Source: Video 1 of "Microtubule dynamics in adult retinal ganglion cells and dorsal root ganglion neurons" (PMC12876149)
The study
The authors culture retinal ganglion cells (RGCs, central nervous system) and dorsal root ganglion neurons (peripheral nervous system) from the same adult female Sprague-Dawley rats, and compare microtubule growth in their regrowing neurites.

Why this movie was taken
It is the example recording of an RGC, for comparison with a dorsal root ganglion neuron in the next video. The dissociated cell was electroporated with EB3-GFP, plated on poly-L-lysine and laminin, and filmed live 4 days after transfection. EB3-GFP (the only channel, shown in grey) binds the growing plus ends of microtubules, which appear as small comet-like spots. Single panel, spinning disk confocal, 100x objective. The methods give one frame every 3 s for 3 min, which fits the 61 frames. No clock or scale bar is printed in the frames.

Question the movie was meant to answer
How many EB3 comets are there in the neurites of this RGC, how fast do they move, and in which direction relative to the cell body?

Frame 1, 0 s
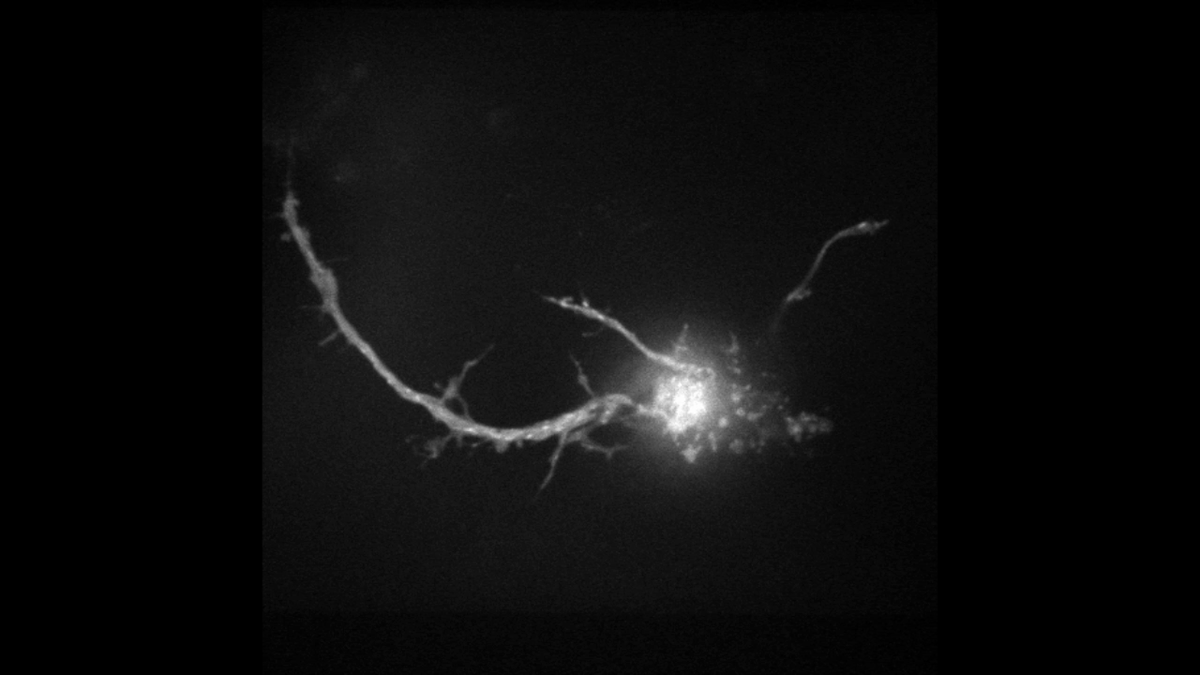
This adult retinal ganglion cell, cut off from its axon and its retina by dissociation, is rebuilding neurites on laminin, and its microtubules have to supply both the scaffold and the transport tracks for that regrowth. Each microtubule grows by adding GTP-tubulin at its plus end. EB3 recognises the short, freshly added region and falls off as the lattice matures, so EB3-GFP marks only ends that are growing, and a spot should vanish when its microtubule pauses or shrinks. In other neurons, axonal plus ends point almost uniformly away from the soma, whereas vertebrate dendrites have mixed polarity; yet in developing rat hippocampal neurites the growing ends are mostly outward too (PMC12718633), so an outward bias alone would not identify an axon. Comet direction therefore reports how the growing part of the array is oriented, and comet number and speed report how actively it grows.

The cell has already regrown one long, thick neurite with several short side branches, a shorter process bearing only a small side spike and a curl near its tip, and a thin process on the opposite side that probably joins the soma out of focus. Small bright streaks lie along the shafts, densest in the thick proximal neurite, and are candidate growing ends above a haze of unbound EB3-GFP. The soma is too bright to resolve single ends. The rounded bodies beside it may be membrane blebs or adhesions. Direction and speed cannot be judged from one frame.

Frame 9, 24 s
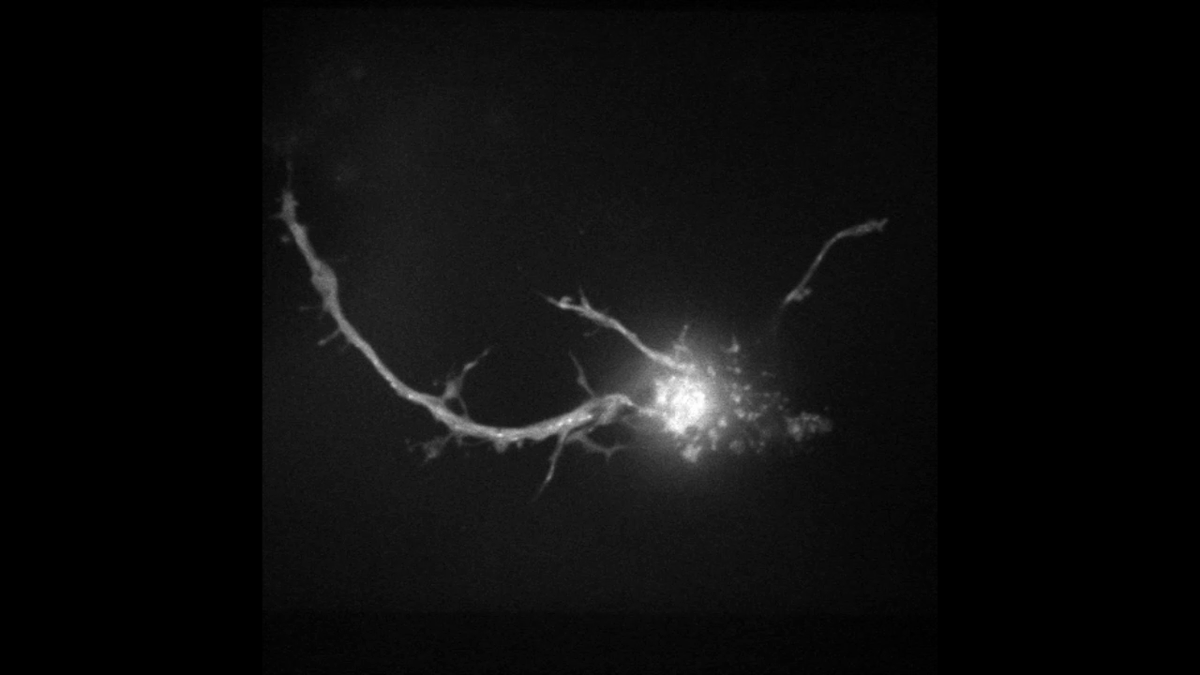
The neuron is extending microtubules away from its soma in all three of its main processes, while the shafts themselves hold their shape. The EB3 streaks are travelling plus ends: comets advance outward along the thick proximal shaft, through the narrow neck, toward the tip of the shorter process and along the thin opposite process. Several persist through the whole 24 s, so these ends are not flickering on and off. The clearer ones cover about 0.3 to 0.6 soma diameters per minute. The outward run in the opposite process fits its being a neurite of this cell with plus ends pointing distally.

Growth also reaches the side branches. In the longer proximal branch one comet moves toward the tip for most of the interval and another, farther out, from 21 s. Such ends probably help stabilise branches and give motors tracks into them.

The short proximal branch beside it is an exception. Its spot starts partway along the branch and moves steadily back toward the junction with the thick shaft between 0 and 18 s. Either that microtubule is oriented plus end toward the shaft, or this strand is not a simple side branch.

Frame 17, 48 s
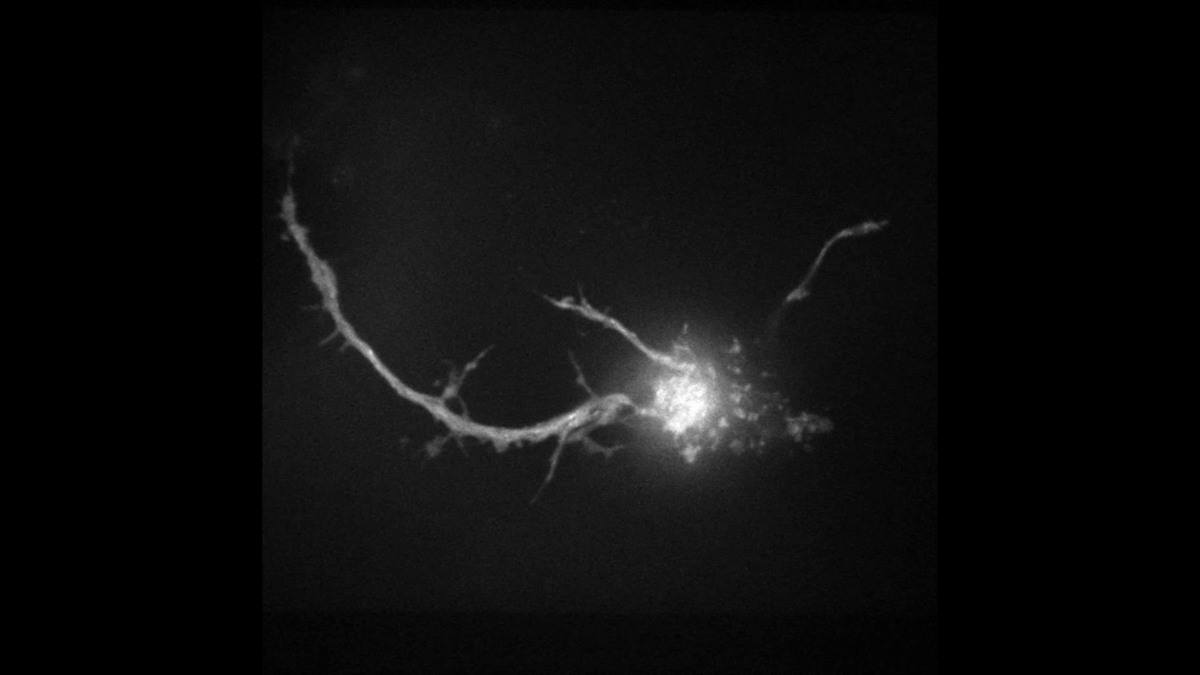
Outward microtubule growth continues in every main process, and EB3 still redistributes much faster than the neurites change shape. In the shorter process, EB3 spots step outward from the middle of the shaft between 21 and 48 s; the compact spot at 39 s belongs to this movement, which may join more than one overlapping comet. A second comet emerges from the neck from 30 s, heading away from the soma, and others move outward along the thick shaft and the opposite process.

In the longer proximal branch the distal comet runs on toward the tip until about 33 s and then disappears, as expected when a microtubule stops growing near the end of its track. In the short proximal branch a new spot again moves inward, toward the shaft, from 30 s. A repeat in the same place and direction makes a chance match unlikely.

The distal swelling broadens slightly to about 36 to 48 s and becomes more drawn out; cargo or local cortical remodelling could do this, and EB3 alone cannot tell them apart. A thin curved thread shows beside the distal side branch at 39 s, probably a filopodium swinging through focus. Neither neurite attached in focus shows clear net elongation.

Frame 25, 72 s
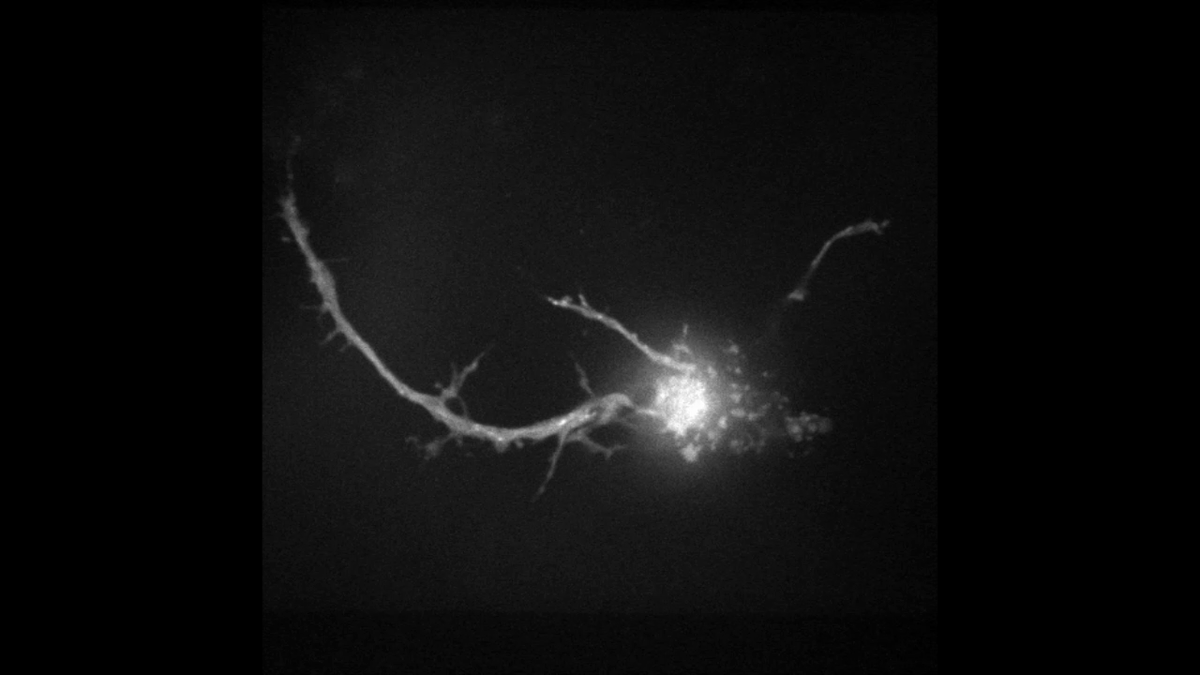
Growing plus ends now run all the way to the end of the shorter process. EB3 spots advance along its last stretch toward the tip between 48 and 72 s, which shows that the spot near the tip at 72 s is an outward-growing end and not merely one in that place. Another passes into the small side spike between about 60 and 72 s. The tip itself extends no further, so polymerisation here is not matched by net advance; outgrowth also depends on actin and adhesion to laminin.

In the thick neurite, the streak beside the proximal branch point at 60 s and the one farther from the soma at 72 s are different growing ends. The farther one can be followed outward from about 27 s, at roughly 0.5 soma diameters per minute. From 63 s a further comet leaves the soma through the neck, so the soma side keeps feeding outward growth. The short proximal branch again carries its spot inward until about 66 s.

A broad bead starts to move from the tip of the longer proximal branch back toward its base after about 57 s. It is wider than a comet and travels the other way, so it is probably cytoplasm or membrane carried inward by a retracting filopodium or retrograde actin flow.

The distal swelling is slimmer than at 48 s; the cause remains unresolved.

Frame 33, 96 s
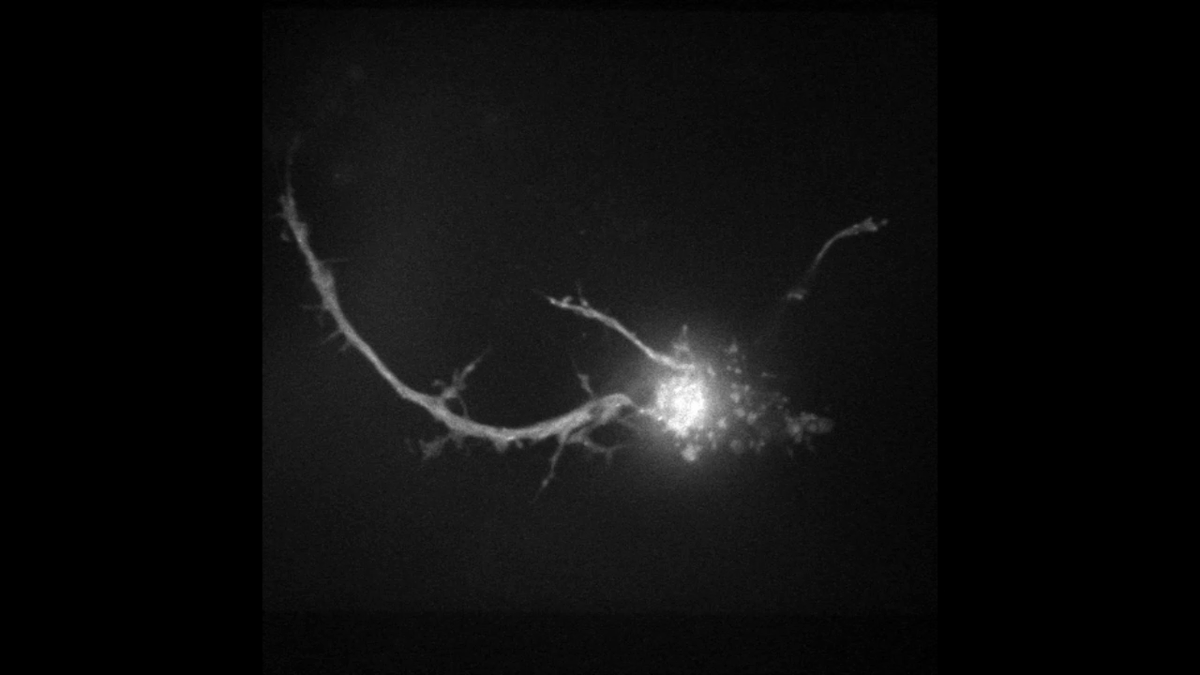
Growing microtubule ends keep streaming outward, and the side branches now carry material the opposite way. In the thin opposite process, two comets move distally between about 66 and 96 s, at roughly 0.5 to 0.7 soma diameters per minute. In the thick neurite one of the bright streaks of 72 s fades soon afterwards, while other ends grow outward along the shaft, including one starting far from the soma at about 90 s. A spot stands out at 96 s in the neck that all soma-neurite traffic must use.

In the shorter process, EB3 spots continue along the final stretch and one lies close to the extreme tip by 96 s, ahead of the 72 s position. The brighter knob behind it stays in place and is probably thicker cytoplasm at the root of the curl.

The bead in the longer proximal branch keeps drifting toward the base. Similar beads move inward along the small branch opposite it, whose swelling becomes more compact by 96 s, and along the distal side branch. Basal movement in three branches at once suggests a shared process, perhaps actin-driven retrograde flow or retraction. None of these branches gains length.

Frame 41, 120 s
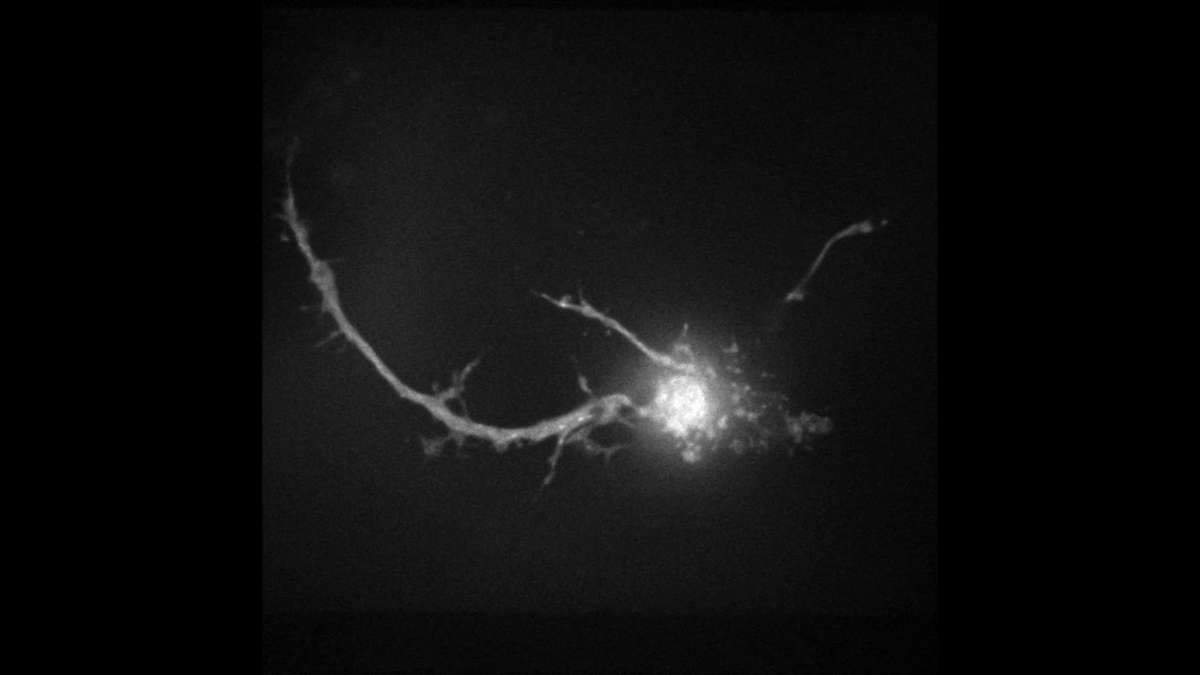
The neuron sustains individual microtubule growth runs for many tens of seconds. In the shorter process, the spot at 108 s on the soma side is a comet that can be followed outward from about 84 s, at close to 0.5 soma diameters per minute. A separate spot brightens near the tip from 105 s, so several microtubules grow there in parallel.

The neck spot moves away from the soma between 96 and 108 s, like the earlier ends in that passage. Far along the thick neurite one end grows outward until about 111 s at nearly twice the usual speed. Near the proximal branch point, a growing end passes from the shaft region into the base of the longer branch, where it stands out by 117 to 120 s. Microtubule growth therefore does turn into this branch, giving motors a new track there. In the short proximal branch, a spot at 108 to 123 s again moves inward.

A thin filament beyond the shorter process's tip is longest at 120 s, probably a filopodium, since the shaft behind it does not advance. The distal swelling, narrowest around 100 s, is fuller again by 120 s, so its slimming was reversible. The end of the opposite process draws together from a splayed to a more compact shape.

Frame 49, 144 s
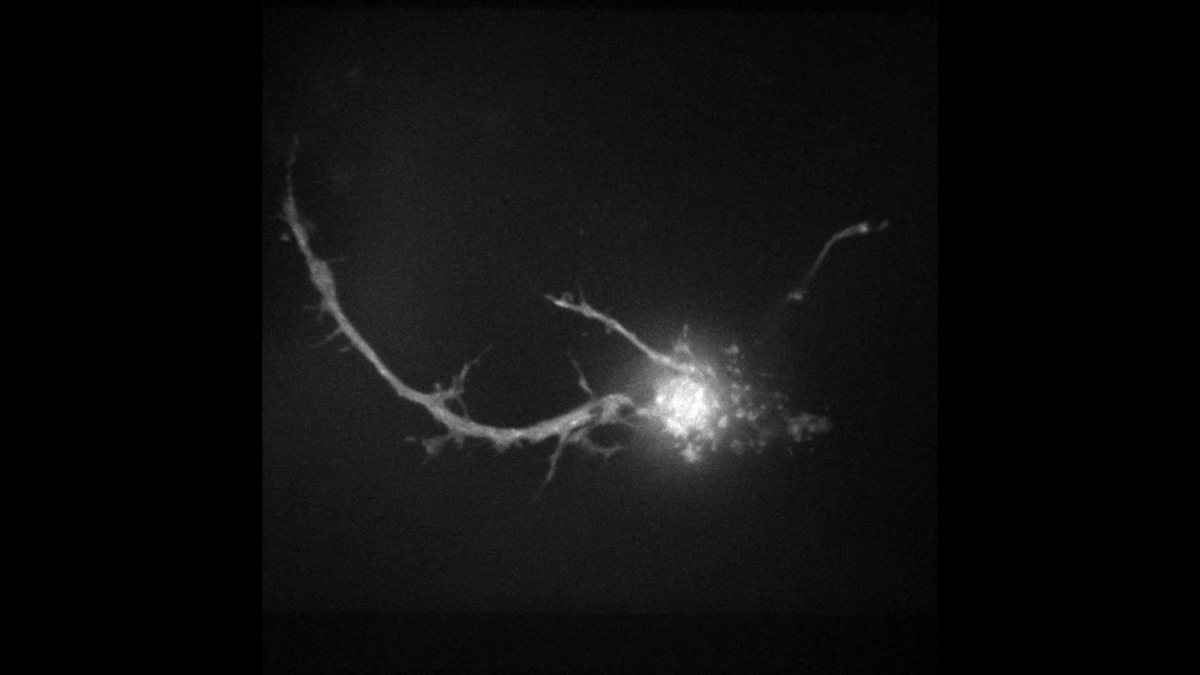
One microtubule in the shorter process is still growing after about a minute. The EB3 spot midway along the shaft at 129 and 132 s is the comet seen nearer the soma at 108 s, and it keeps moving outward through 144 s, though it dims. Outward growth also continues in the distal part of the thick neurite, and another end starts along the shaft toward the proximal branch point from about 135 s. The short proximal branch sends one more spot inward around 135 to 141 s.

The fine edges remodel around this steady growth. The thin filament beyond the shorter process's tip draws back by about 135 s. The curl beside this tip, present since the start, shrinks to a small bead by 129 to 135 s and then reopens as a loop by 144 s. The bead in the longer proximal branch reaches the middle of the branch and spreads out, ending its inward run. In the small branch opposite, the outer filament brightens while its swelling stays near the base. These are probably actin-driven changes, since no comet can be followed into the filaments.

The distal swelling keeps the fuller form it regained by 120 s.

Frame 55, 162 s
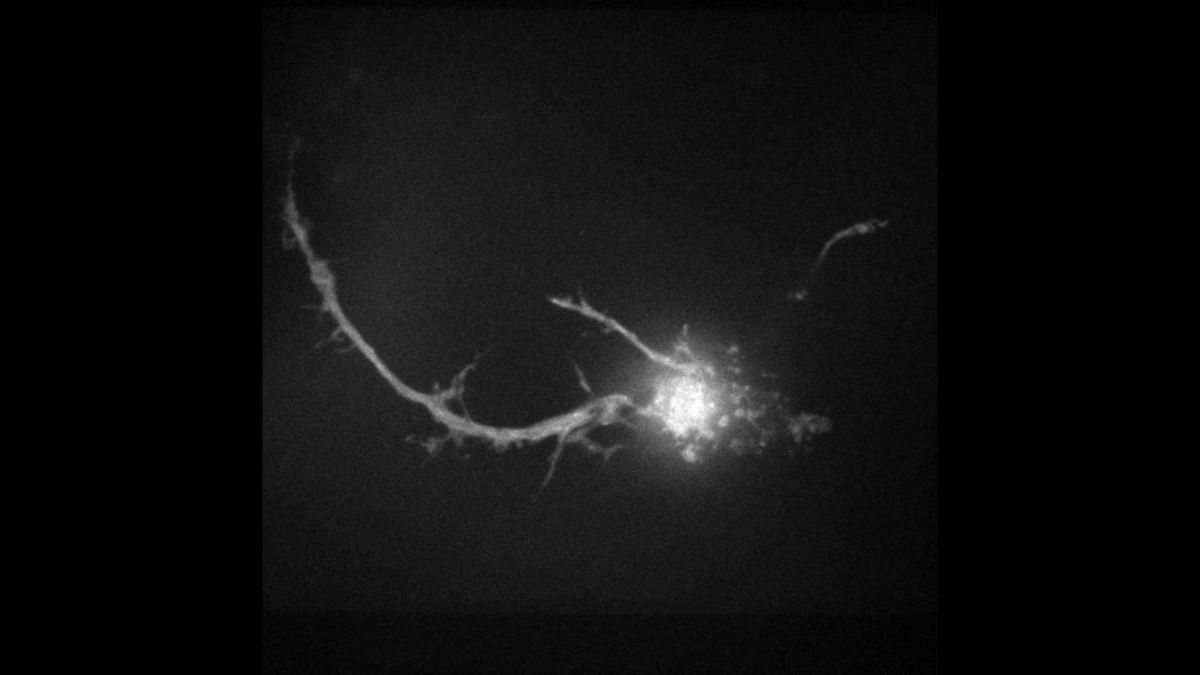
Plus ends still advance away from the soma, but fewer stand out from the shaft. The long-lived comet in the shorter process is followed outward through this interval, faintly. The spots near the proximal branch point around 150 s belong to one end creeping along the shaft toward the branch. In the proximal and middle parts of the thick neurite, comets are now weaker relative to the surrounding haze than in the first minute, although the shaft edges are just as sharp. Defocus is therefore a poor explanation there, and uniform bleaching should dim comets and haze together; fewer or less EB3-loaded growing ends would fit. In the short proximal branch a new spot starts inward at about 156 s.

The loop beside the shorter process's tip weakens around 150 s, opens again from 153 to 159 s and is gone by 162 s, with no net advance. A filopodium that bends, lifts off the laminin and folds back would fit, though movement through the focal plane could explain the brief disappearance.

Far along the thick neurite, a small side protrusion broadens into a loop-like outline by 162 s, probably another actin-driven change. The distal swelling barely changes. The shaft of the opposite process dims, more likely from defocus than from microtubule loss.

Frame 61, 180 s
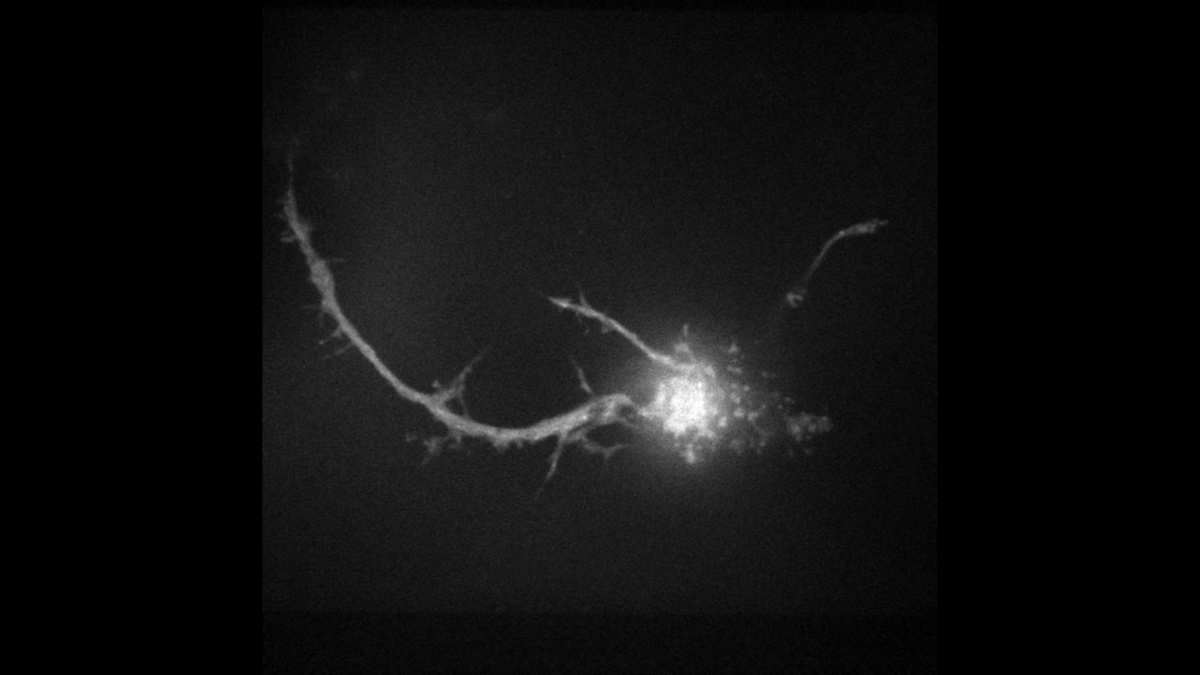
The neuron ends the recording still growing microtubules outward inside shafts that have not clearly lengthened. The comet in the shorter process can be followed to about 171 s, nearly a minute and a half after it first stood out, and it has crossed about two thirds of a soma diameter. EB3 also brightens near the tip of this process at 165 to 168 s. The spot at the base of the longer proximal branch at 171 to 174 s is the end that had been approaching along the shaft since about 135 s. Beads farther out in that branch at 177 s might suggest entry, but they lie too far ahead to be the same end. In the short proximal branch the last spot is still moving inward, toward the shaft, at 180 s.

The fine edges remain plastic. The distal loop collapses into short spikes, and a faint thread extends again beyond the shorter process's tip by 174 to 180 s, probably a filopodium like the one that was longest at 120 s.

The opposite process becomes visible again along its shaft, supporting defocus over microtubule loss. Its soma-facing end brightens into a small hook, from focus or local remodelling.

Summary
This adult RGC maintains regrown neurites by continually adding tubulin at microtubule plus ends. Over 3 min, EB3 comets travelled away from the soma in the thick neurite, the shorter process, the longer proximal branch, the neck and the thin opposite process. Clear runs lasted from about 10 s to a minute or more; one in the shorter process is followed from about 84 to 171 s. Some growing ends reached the tip of the shorter process (48–96 s) and one turned into the base of the longer branch (by 120 s). The main shafts showed no clear net elongation, so this growth renews tracks and probably supplies branches without driving visible advance.

The edges were more changeable. A curl beside the shorter process's tip was present from 0 s, shrank by 135 s, reopened as a loop by 144 s and was gone by 162 s. A filament beyond that tip was longest at 120 s and returned by 180 s. A distal side loop broadened by 162 s and collapsed by 180 s. These are probably actin-driven filopodia. The distal swelling went through one cycle: broadest at 36–48 s, slimmest around 100 s, then fuller from 120 s.

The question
Direction: growth is strongly outward. Automatic tracking along the thick neurite, shorter process, longer branch and opposite process found about 80 outward runs and 18 inward; the same tracking on frames in random order gave about 20 each way. The inward runs are thus no more than chance, and some are drifting structures rather than comets. The exception is the short proximal branch, outside that count, where successive spots moved toward the shaft. An outward array does not by itself identify an axon, since growing ends are mostly outward in other developing neurites too (PMC12718633).

Speed: clear runs covered about 0.3–1 soma diameters per minute, typically 0.45. Without a scale bar this is only an estimate: about 0.07–0.15 µm/s if the soma is 10–20 µm wide, slower than the 0.2–0.4 µm/s reported with EB1 in cultured hippocampal neurons (PMC2717962).

Number: several tens of runs in 3 min. An exact count is unsafe, because comets overlap in the thick shaft and one comet can be split into several runs.

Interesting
1. Comets in the proximal and middle thick neurite weaken relative to the shaft haze, from about 0.20 of it in the first 30 s to about 0.13 or less in the last minute; the distal part changes less. Shaft edges stay equally sharp and uniform bleaching should spare the ratio, so growth may really decline, perhaps under illumination. Moderate confidence in the change, low in the cause; vary the light dose and compare comet counts.

2. The short proximal branch sends spots toward the shaft at 0–18, 30–66, 105–123, about 135–141 and 156–180 s, repeatedly from partway along. I am fairly sure of the direction. Its microtubules may be plus end toward the shaft with a local nucleation site, or the strand may join the soma separately. A z-stack with tubulin staining, and EB3 imaging after laser cutting, would separate these.

3. Broad beads drift from tip toward base in three side branches, most clearly between about 50 and 145 s, while comets in the longer one go outward. Retrograde actin flow or filopodial retraction is my guess; image EB3 with LifeAct and inhibit myosin II.

4. The rounded bodies beside the soma persist in roughly the same places from 0 to 180 s. In other cells, blebs usually retract within a minute or two, so these are more likely stable adhesive remnants or a beaded, degenerating process than active blebs. Moderate confidence; image membrane and adhesion markers in a z-stack, and photobleach EB3 to test continuity with the soma.

